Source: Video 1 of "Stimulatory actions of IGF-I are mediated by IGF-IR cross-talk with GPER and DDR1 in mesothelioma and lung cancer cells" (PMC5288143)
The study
The authors treat human IST-MES1 mesothelioma and A549 lung cancer cells with the growth factor IGF-I or with collagen I, and test the parts played by the IGF-I receptor (IGF-IR), the G protein estrogen receptor (GPER) and the collagen receptor DDR1, using inhibitors and gene silencing.

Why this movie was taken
It belongs to a set (Videos 1-6) of IST-MES1 cells given vehicle, IGF-I or collagen I, with or without a DDR1 inhibitor. Which treatment this file shows is not stated; as the first it may be the vehicle control, but this is unsure. Single panel, grey transmitted-light images, no fluorescent marker. Cells were seeded in 6-well plates and kept at 37 °C and 5% CO2. The methods state one image every 10 min for 8 h; no clock is printed, and the file's frame count does not clearly match this. Scale bar 100 µm.

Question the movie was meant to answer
How do individual cells move and change shape over the recording under this condition?

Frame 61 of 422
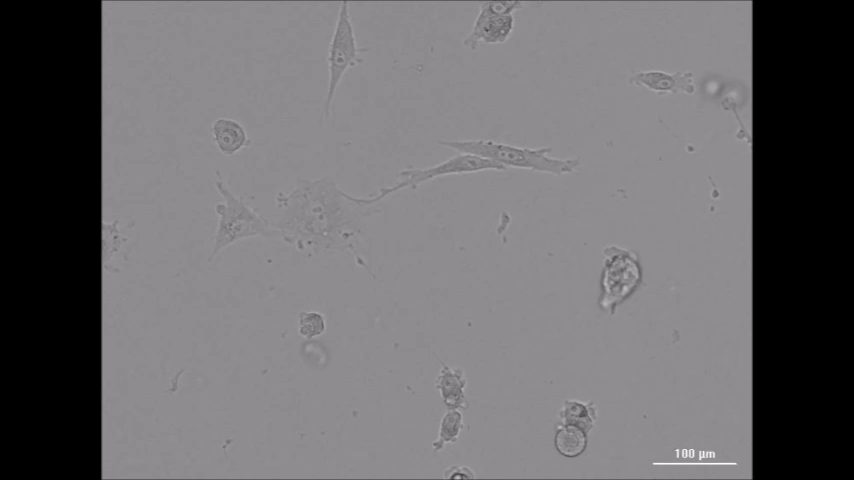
These are IST-MES1 mesothelioma cells under vehicle, as the film's opening title states, so this is the untreated baseline. They are seeded sparsely enough that most must move as individuals. A cell like this crawls by polymerising actin to push out lamellipodia and thin protrusions, gripping the substrate through integrin adhesions, and using myosin to pull the rear forward. In the study, IGF-I acting through IGF-IR and collagen I acting through the receptor tyrosine kinase DDR1 are tested as inputs to this machinery, with GPER as a further partner. Neither ligand was added here, so what follows is the cells' own basal behaviour.

The population starts out mixed in shape. Several cells are strongly elongated, including two spindles lying against each other, one with a long process reaching toward a very flat, widely spread cell, which implies firm adhesion. Others are compact with ruffled or blebbed edges, probably weakly spread or remodelling their cortex. A smooth round cell touches a ruffled neighbour; it could be entering mitosis or just poorly attached. A thick, granular, refractile cell may be stressed, or may be more than one cell piled together. Tapered and lopsided outlines suggest that some cells are polarised, but one frame cannot show which are migrating.

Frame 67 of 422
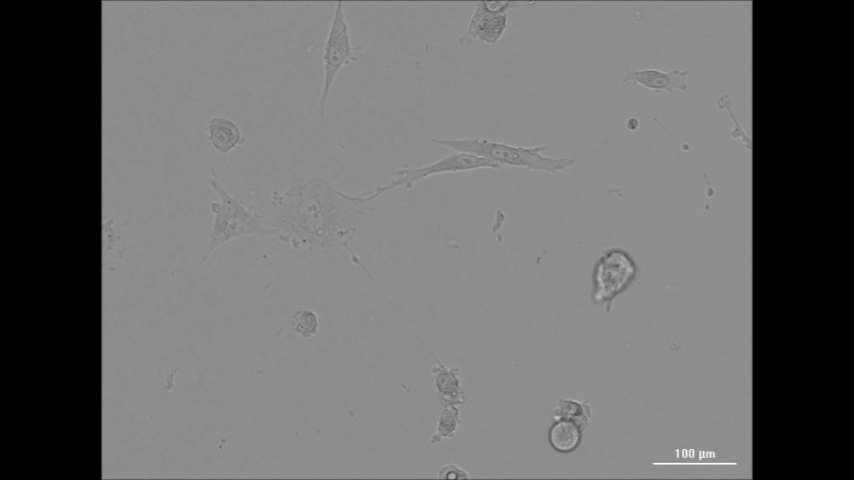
The cells are remodelling their edges faster than they are relocating. Spindles, the flat cell and fixed debris all shift together by the same small amount, so that movement is stage drift, not migration. The paired spindles keep their overlap and the long process still reaches the flat cell, consistent with stable adhesions.

The clearest change is in the thick, granular cell: the ruffled lamella at its upper end draws in by the middle of the interval, leaving a smoother, more compact margin, while a thin tail persists at the opposite end. Probably actin-driven protrusion there has stalled and myosin tension has pulled the edge back, though some of its change in texture may be focus. This active edge makes a purely inert clump less likely. The small lobed cell also loses its notch and becomes rounder, as expected from blebs or ruffles being reabsorbed. The smooth round cell stays round without dividing, so mitosis versus poor attachment remains open.

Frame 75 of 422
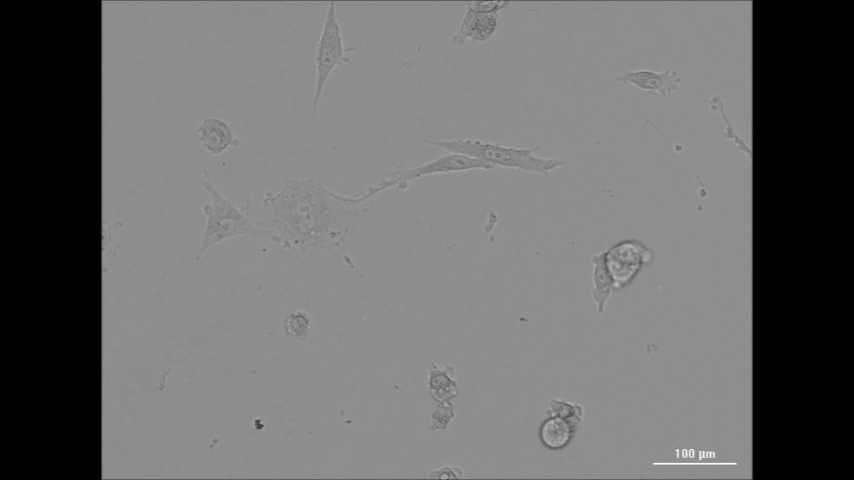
The thick granular body is two cells, and they are now sliding apart. A thin, flat cell with its own nucleus emerges along one flank, first as a dark sliver and then as a complete tapered outline, while the thick, refractile cell shifts off it by roughly 20 µm relative to fixed debris. The flat cell's tip stays put, so its adhesions are probably holding while the weakly attached upper cell moves. This corrects the earlier note: the tail belongs to the flat cell, and the ruffled edge cannot be safely assigned to one polarised cell.

The thick cell pushes out rounded, out-of-focus lobes at its far side, probably blebs raised above the substrate, where cortical contraction drives membrane outward. Whether it is crawling or being displaced is unclear. A late division is less likely, given how unequal the partners are in spreading.

Elsewhere, edges flicker: the right-hand tip of the paired spindles narrows, suggesting partial retraction, but their overlap persists. The smooth round cell remains undivided.

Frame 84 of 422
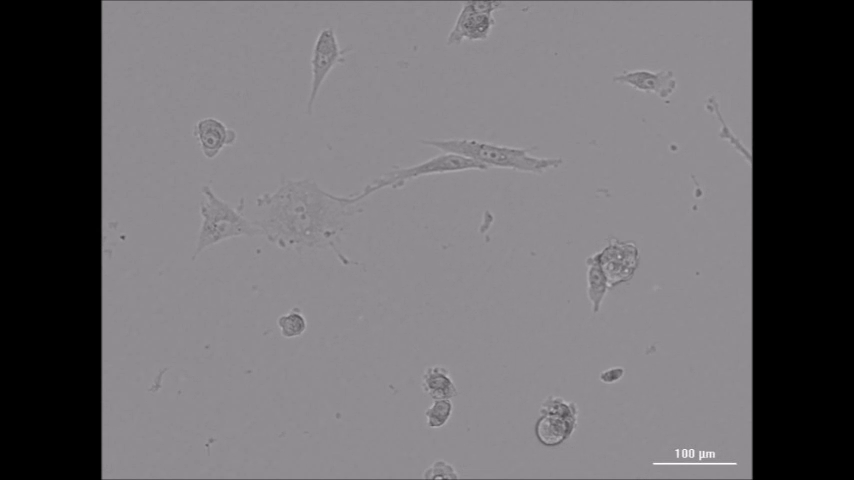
Retraction and blebbing dominate this interval, and little net migration accompanies them. The tapered spindle at the image edge withdraws its long process from beyond the field, by more than 35 µm, and ends as a blunt cell body, while its opposite tail holds its place once stage drift is allowed for. Adhesions at the withdrawn end probably let go, and myosin tension pulled it in. Whether this reverses the cell's polarity needs later frames. The flat cell's thin lower process and the triangular cell's upper process also shorten.

The thick cell inflates a large, clear bleb on its far side, then loses it, leaving a granular, scalloped margin. That fits membrane lifting off the cortex, followed by actin reassembly and bleb retraction. It no longer separates from its flat neighbour, so the earlier sliding has stalled.

The rounded cell near the triangular one grows smooth bulges, also probably blebs. These changes do not start together: the thick cell's bleb comes first, and the spindle's retraction and the rounded cell's bulges follow two images later. That staggering gives no sign of a shared trigger.

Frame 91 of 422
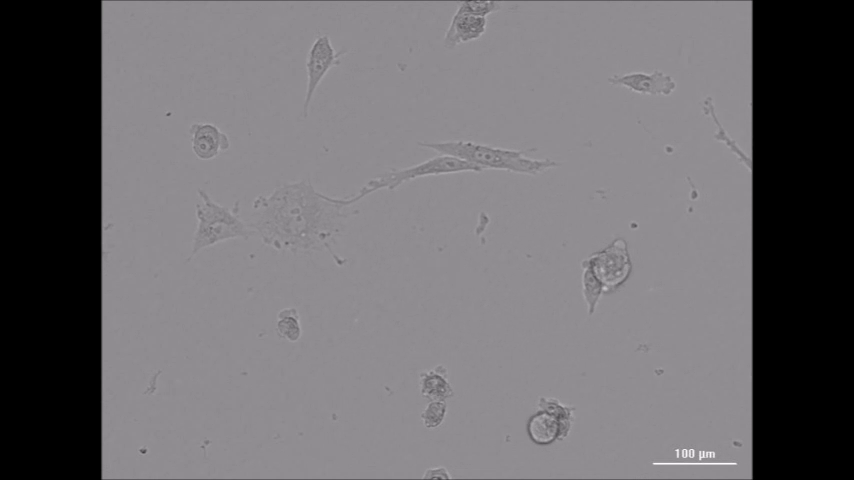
Contractility still dominates in the thick cell, but its blebbing is now seen in one place. Its scalloped surface first smooths into a rounder body, then one clear bleb rises at the end away from its flat partner's tail, and a bleb still stands there in the last image as the body tapers toward it. Probably the cortex has weakened or detached from the membrane there, so internal pressure escapes at one site. In other cells a bleb expands within about 10–30 s and retracts in 1–2 min (PMC4632591), faster than images minutes apart can follow, so this may be a repeatedly used site and not one lasting bleb. It could be an early polarity cue, but the cell does not crawl off. The flat partner stays in place.

The cell that lost its long process keeps drawing its blunt end toward the nucleus, by several micrometres after drift, while its tail holds. Retraction therefore continues without a visible new front, so polarity reversal is unproven. By contrast, the far upper-right cell fills its lobed end into a broader, scalloped lamella, a small net protrusion probably driven by actin.

The paired spindles barely change. The smooth round cell stays undivided and now stands out more clearly from its ruffled, spread neighbour.

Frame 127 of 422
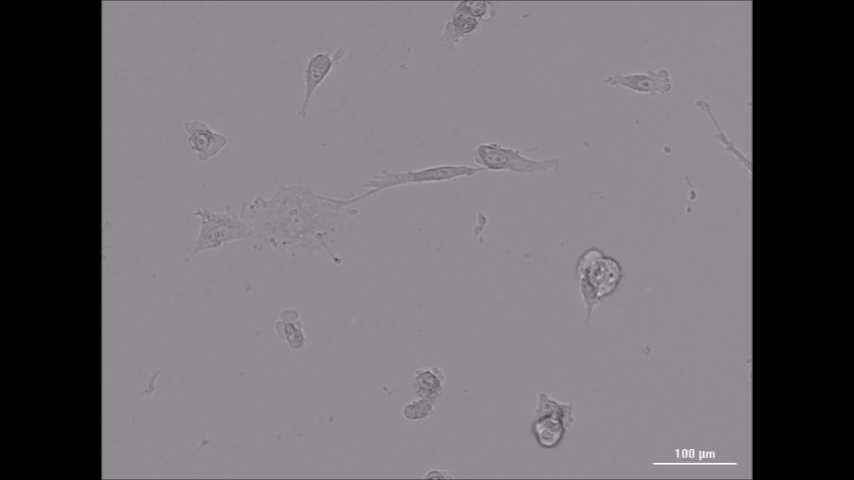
The paired upper spindle finally lets go at one end. Its overlapping process holds for most of the interval, then draws in by roughly 65 µm over the last two images to leave a blunt, thicker body, while the opposite tip stays put and the nucleus shifts toward it. That pattern suggests adhesion failure and elastic and myosin-driven recoil, as in rear release by crawling cells. Its partner stays stretched out, still touching it and the flat cell. The triangular cell's upper process collapses at about the same time, and its nucleus shifts about 6 µm toward the flat cell.

The lower cell of the small pair advances more gradually: a smooth lobe swells sideways, then the body follows by about 15 µm, probably pressure-driven protrusion with some adhesion. Two other compact cells also extend broad lobes.

The thick cell's bleb site keeps switching sides, which weakens my earlier polarity-cue suggestion. Beneath it, the flat partner's thin tail lengthens by about 10 µm, a slow protrusion away from the thick cell. The cell that lost its long process continues to retract but now extends a short paddle beside its blunt end, a possible new front. The smooth round cell, still undivided, changes its overlap with its neighbour.

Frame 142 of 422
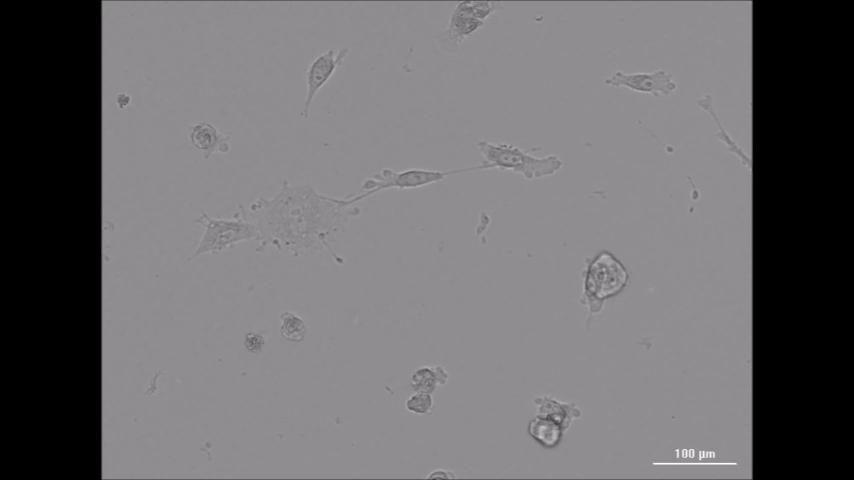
The release of the paired upper spindle is followed by contraction of its partner. The end of the partner facing it tapers early into a thin strand, a probable retraction fibre or membrane tether, while the body shortens, its nucleus moves about 35 µm toward the flat cell, and its opposite end turns lobed. The strand persists to the end, so the two cells remain linked, and the partner still holds the flat cell. The upper spindle meanwhile shifts its nucleus about 17 µm the other way and respreads, broadening its far tip into a scalloped lamella, probably by renewed actin protrusion once tension dropped. Its blunt end also ruffles, so it has not committed to one front.

Both three-lobed compact cells draw in most of their lobes and round up. The lower cell of the small pair also pulls in its lobe, so its earlier advance was partly reversible. The thick cell still blebs at shifting sites without crawling away, while its flat partner's thin tail lengthens further. The smooth round cell turns bilobed, then angular, without separating into two, which makes mitosis less likely.

Two small granular bodies appear abruptly in the last image, far apart; they are probably cells or fragments drifting through, not daughters.

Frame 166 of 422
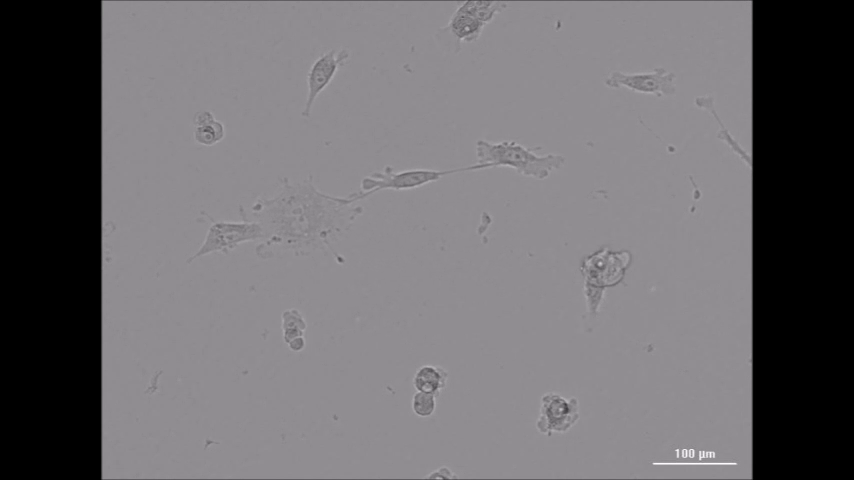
The weakly attached cells sort themselves out while the spread cells hold or extend their ground. The smooth round cell vanishes from beside its ruffled neighbour in one early step, leaving no daughters. It was too large to be hidden in that neighbour, whose lobes already underlay part of the spot, so it probably detached and floated away. That favours poor attachment over mitosis. The two small granular bodies also disappear, so they had not settled firmly.

The ruffled cell now shows lobes around its whole margin and keeps reshaping them. Protrusion in every direction, with no dominant front, fits its failure to travel. The isolated compact cells likewise swing between rounded and lobed forms, probably through repeated pressure-driven bulging and cortical contraction. The thick cell blebs, smooths over, then blebs at new sites. Its flat partner is not merely anchored: its thin tail opens into a faint, fan-like foot, probably a lamella spreading by actin at the end away from the thick cell.

The strand between the former paired spindles persists and thickens slightly, so it is a durable link. The upper spindle's blunt end broadens into a scalloped edge while its far tip stays spread, leaving it spread at both ends with little net displacement. The triangular cell's nucleus moves about 8 µm further toward the flat cell.

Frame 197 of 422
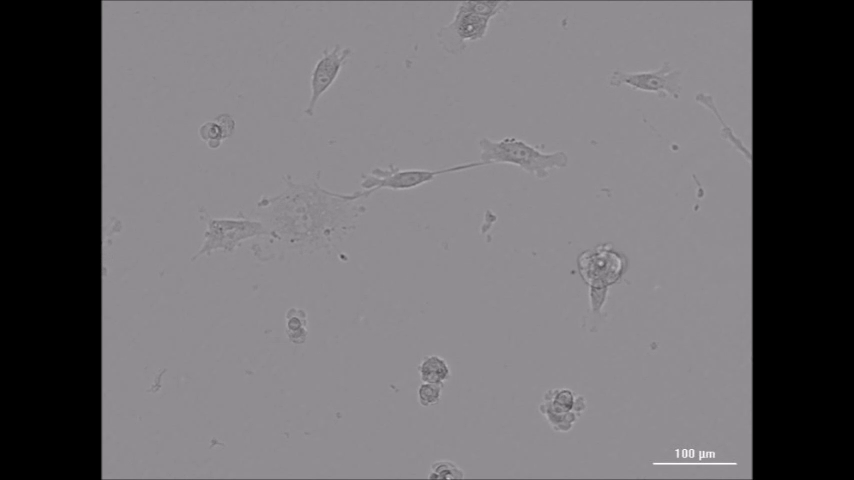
The sparse population now splits into two mechanical states. Weakly spread cells keep remodelling their surface without travelling, while spread cells keep their adhesions and move slowly. The isolated compact cells repeatedly swap lobes between sides and end near their starting positions once stage drift is allowed for. The ruffled cell's margin resolves into rounder, separate lobes, more like blebs than an actin-driven lamella. Cortical contraction without stable adhesion probably explains why so much shape change yields so little migration.

The thick cell follows the same rule: its blebs shift from side to side, then its body rounds up and ends about 10 µm farther over its flat partner. Round clear bodies inside it come and go in view, possibly vacuoles or a focus effect. The partner's foot fills out into a thin, ragged lamella. The small pair moves together by a similar distance, still in contact, as its smooth lower cell turns ruffled and then shrinks.

The flat cell's thin lower process fades but its tip stays fixed, consistent with retraction leaving an adherent remnant. The strand between the former paired spindles persists, yet the partner's body creeps about 13 µm along its process toward the flat cell, so it is translocating slowly while still tethered behind. The upper spindle draws in some of its scalloped edge.

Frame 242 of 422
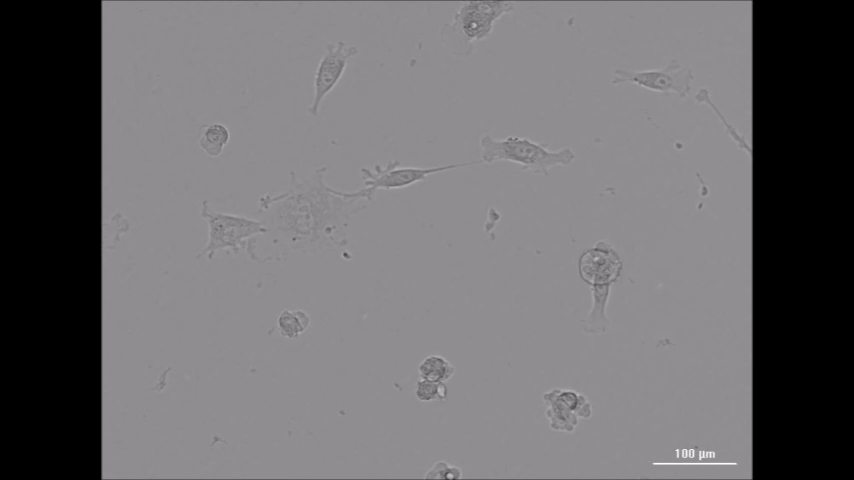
The two mechanical states persist, and the attached cells now show slow, directional movement. The triangular cell draws its tip about 15–20 µm back from the flat cell after drift, while its far upper corner gradually extends a process; the flat cell meanwhile spreads a thin lamella beneath the retreating tip. Adhesion at the upper corner, with myosin-driven retraction on the flat cell's side, could be shifting the triangular cell's polarity, although its body barely moves. The far upper-right cell advances its broad lamella roughly 10 µm with its tail still extended, so it is probably elongating. The thick cell's flat partner also shows a flared, spread foot.

The strand between the former paired spindles loses about half its optical mass, probably as its cytoplasm drains back into the cell body, but still reaches the upper spindle. The partner creeps another 13 µm or so toward the flat cell.

The weakly spread cells keep cycling. One compact cell briefly becomes a two-lobed dumbbell, then returns to a single body, which argues against completed division and fits cytoplasm squeezed between lobes by uneven cortical contraction. The thick cell shows two large side blebs in some images, then none, and ends smoothly rounded with a small bleb.

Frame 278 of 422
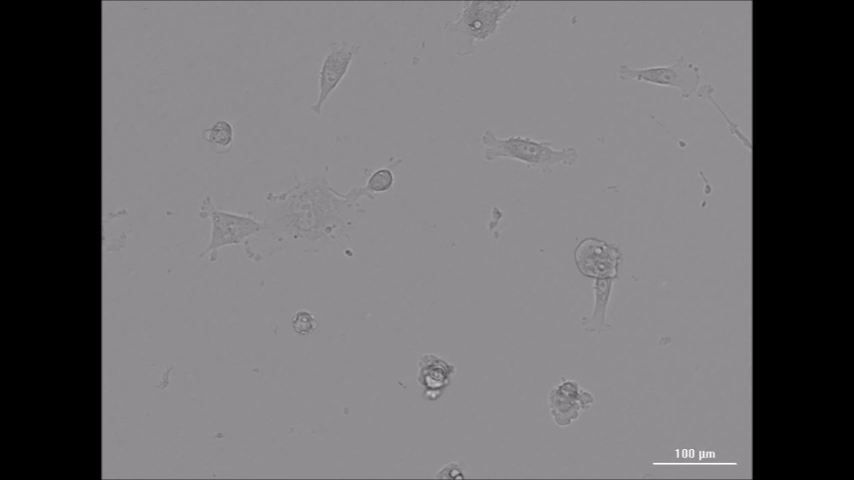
The durable link between the former paired spindles finally fails. The partner's strand thins steadily to less than half its earlier contrast while its body creeps about 13 µm closer to the flat cell. In the last step the strand snaps and the cell collapses into a smooth oval, its body jumping a further 20 µm the same way. It keeps a short bridge to the flat cell and slender remnants where its lobed processes stood, so some adhesions probably held while stored tension recoiled the body. Mitotic rounding could also have pulled the strand free; only respreading or division would separate the two. The upper spindle barely moves, so its own adhesions, not that link, were holding it in place.

The lower cell of the small pair keeps a stalked bleb that later disappears, then slides against its ruffled neighbour until the two overlap as one compact mass, probably drawn together by contact adhesion and contractility. Fusion cannot be inferred. The thick cell trades several side blebs for one broad, smooth lobe, while its flat partner keeps its spread foot.

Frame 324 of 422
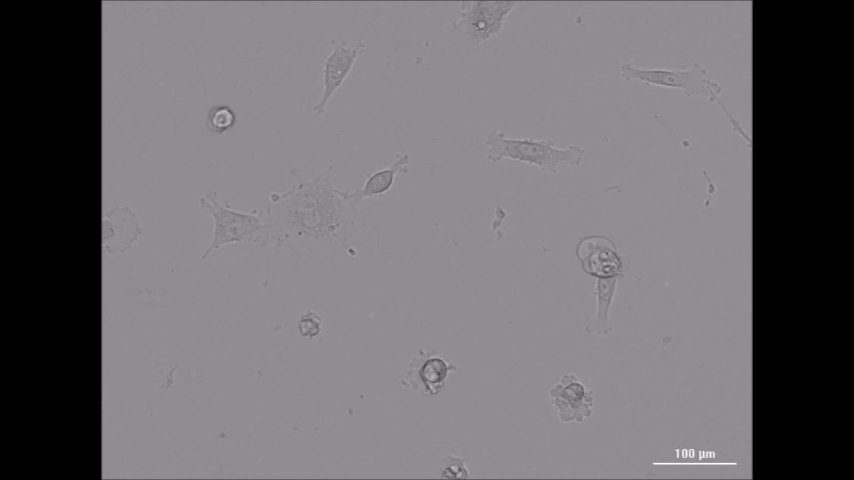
The partner that collapsed now respreads instead of dividing, which favours adhesion failure and recoil over mitotic rounding. Its smooth oval body becomes spindle-shaped while a process thickens away from the flat cell, probably as actin refills the adherent remnant and tension rebuilds. It keeps its bridge to the flat cell. A faint thread, far weaker than the old strand, becomes detectable along the strand's former path, so a retraction fibre was probably left on the substrate.

At the image edge beside the triangular cell, a thin, scalloped lamella advances roughly 10 µm after drift and closes from separate lobes into one curved margin, a rare net protrusion. The far upper-right cell also extends its front until it meets its neighbour's thin process.

The thick cell still cycles. A granular oval body appears beside its flat partner in a single image and then is gone, most likely a passing floating cell; the thick cell ends with one broad clear bleb and its granules packed opposite. The overlapped pair shows a distinct round body above a thin, spiky fringe, so fusion remains unsupported. The upper compact cell shifts about 17 µm and becomes a bright, haloed ball, probably loosening from the substrate, though entry into mitosis is not excluded.

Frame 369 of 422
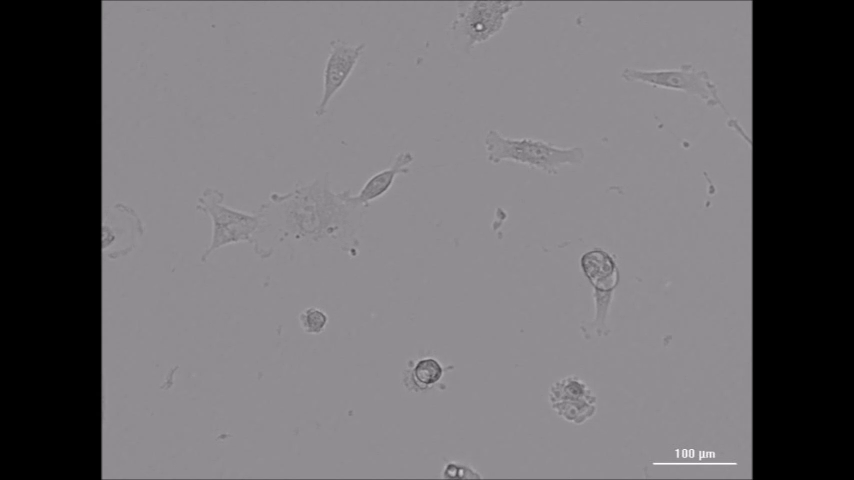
Loss of adhesion now removes another weakly attached cell, while the spread cells stay anchored. The upper compact cell that had rounded up vanishes in the first step, leaving no daughters. That favours loosening over mitosis. A granular cell that appears briefly above the upper spindle could be this one drifting, but its identity cannot be traced.

The thick cell still fails to turn blebbing into travel: it switches bulges between sides, raises one large clear bleb, then ends as a smooth oval with a clear region overlying its flat partner. The overlapped pair's lower lump shrinks to a thin crescent beside the round body, while spiky remnants persist around it, suggesting retraction around residual adhesions.

The recoiled spindle keeps elongating at both ends, and its bridge to the flat cell thickens, consistent with rebuilt adhesion and tension. The flat cell extends a small lobe beneath the triangular cell. The far upper-right cell's lobed front narrows, and its link to its neighbour's process thins, so their contact looks weak.

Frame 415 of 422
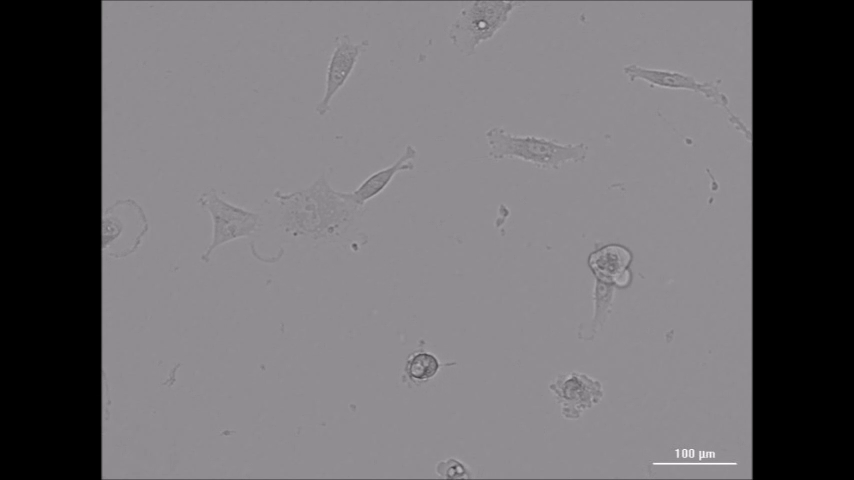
Adhesion again decides which cells remain. The isolated compact cell below the triangular cell squeezes into a round body with a smaller lobe and holds that form for several images. It then appears as a single lobed, brighter body about 20 µm away, and is gone in the next image, leaving no daughters. Detachment after uneven cortical contraction is more likely than division. Small round bodies that appear briefly elsewhere are probably drifting cells, and none can be traced to it.

The thick cell keeps redirecting its blebs, from two lobes to one flank, then the top, then the side near its partner. It still gains little ground, consistent with pressure-driven bulging without traction. By contrast its flat partner pushes its foot outward by about 6 µm, the spiky edge smoothing into a rounded lamella.

The spread cells change slowly. The cell at the image edge fills out its lamella into a nearly continuous fan, probably by actin-driven spreading. The flat cell's lobe beneath the triangular cell widens into a thin crescent. The far upper-right cell narrows, and its neighbour's process turns beaded, suggesting local thinning or retraction. The recoiled spindle keeps its bridge, while the overlapped pair's lower crescent is almost gone.

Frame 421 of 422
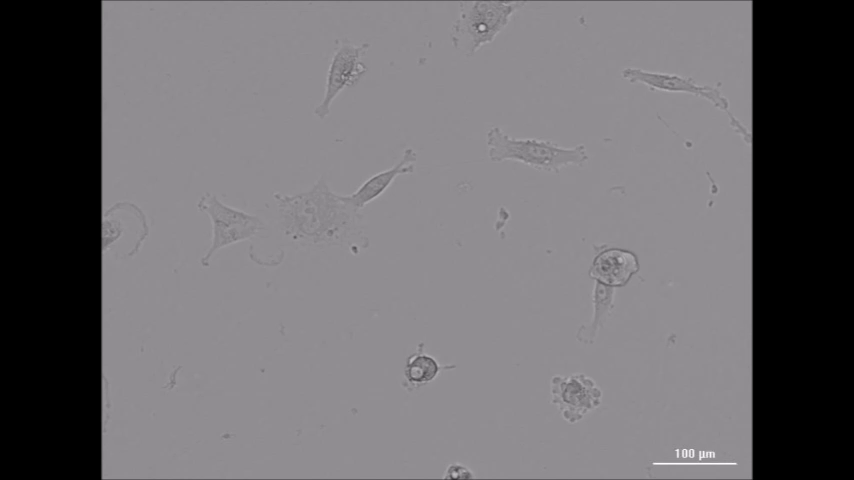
The thick cell again blebs without gaining traction. The clear bleb beside its partner becomes a broad lobe, probably as pressure fills membrane detached from the cortex, and is then gone, though images minutes apart cannot show whether this is one bleb or successive ones. The body ends as a wider oval with small corner bulges, shifted only a few micrometres, while the flat partner keeps its foot. The ruffled cell's irregular fringe still breaks up into discrete round blebs, again without a dominant front.

A granular, lobed cluster appears abruptly on the flank of the tapered cell that lost its long process early on, while that cell's outline barely changes. A settling fragment or floating cell is therefore likelier than sudden blebbing, though the tapered cell cannot be excluded as its source. The edge cell holds its fan-shaped lamella.

The triangular cell, flat cell and recoiled spindle hold position. As the recording ends, shape change still far exceeds net migration for most cells. Because these cells received vehicle, this is basal adhesion and contractility without added IGF-I or collagen I, the baseline against which those treatments must be compared.

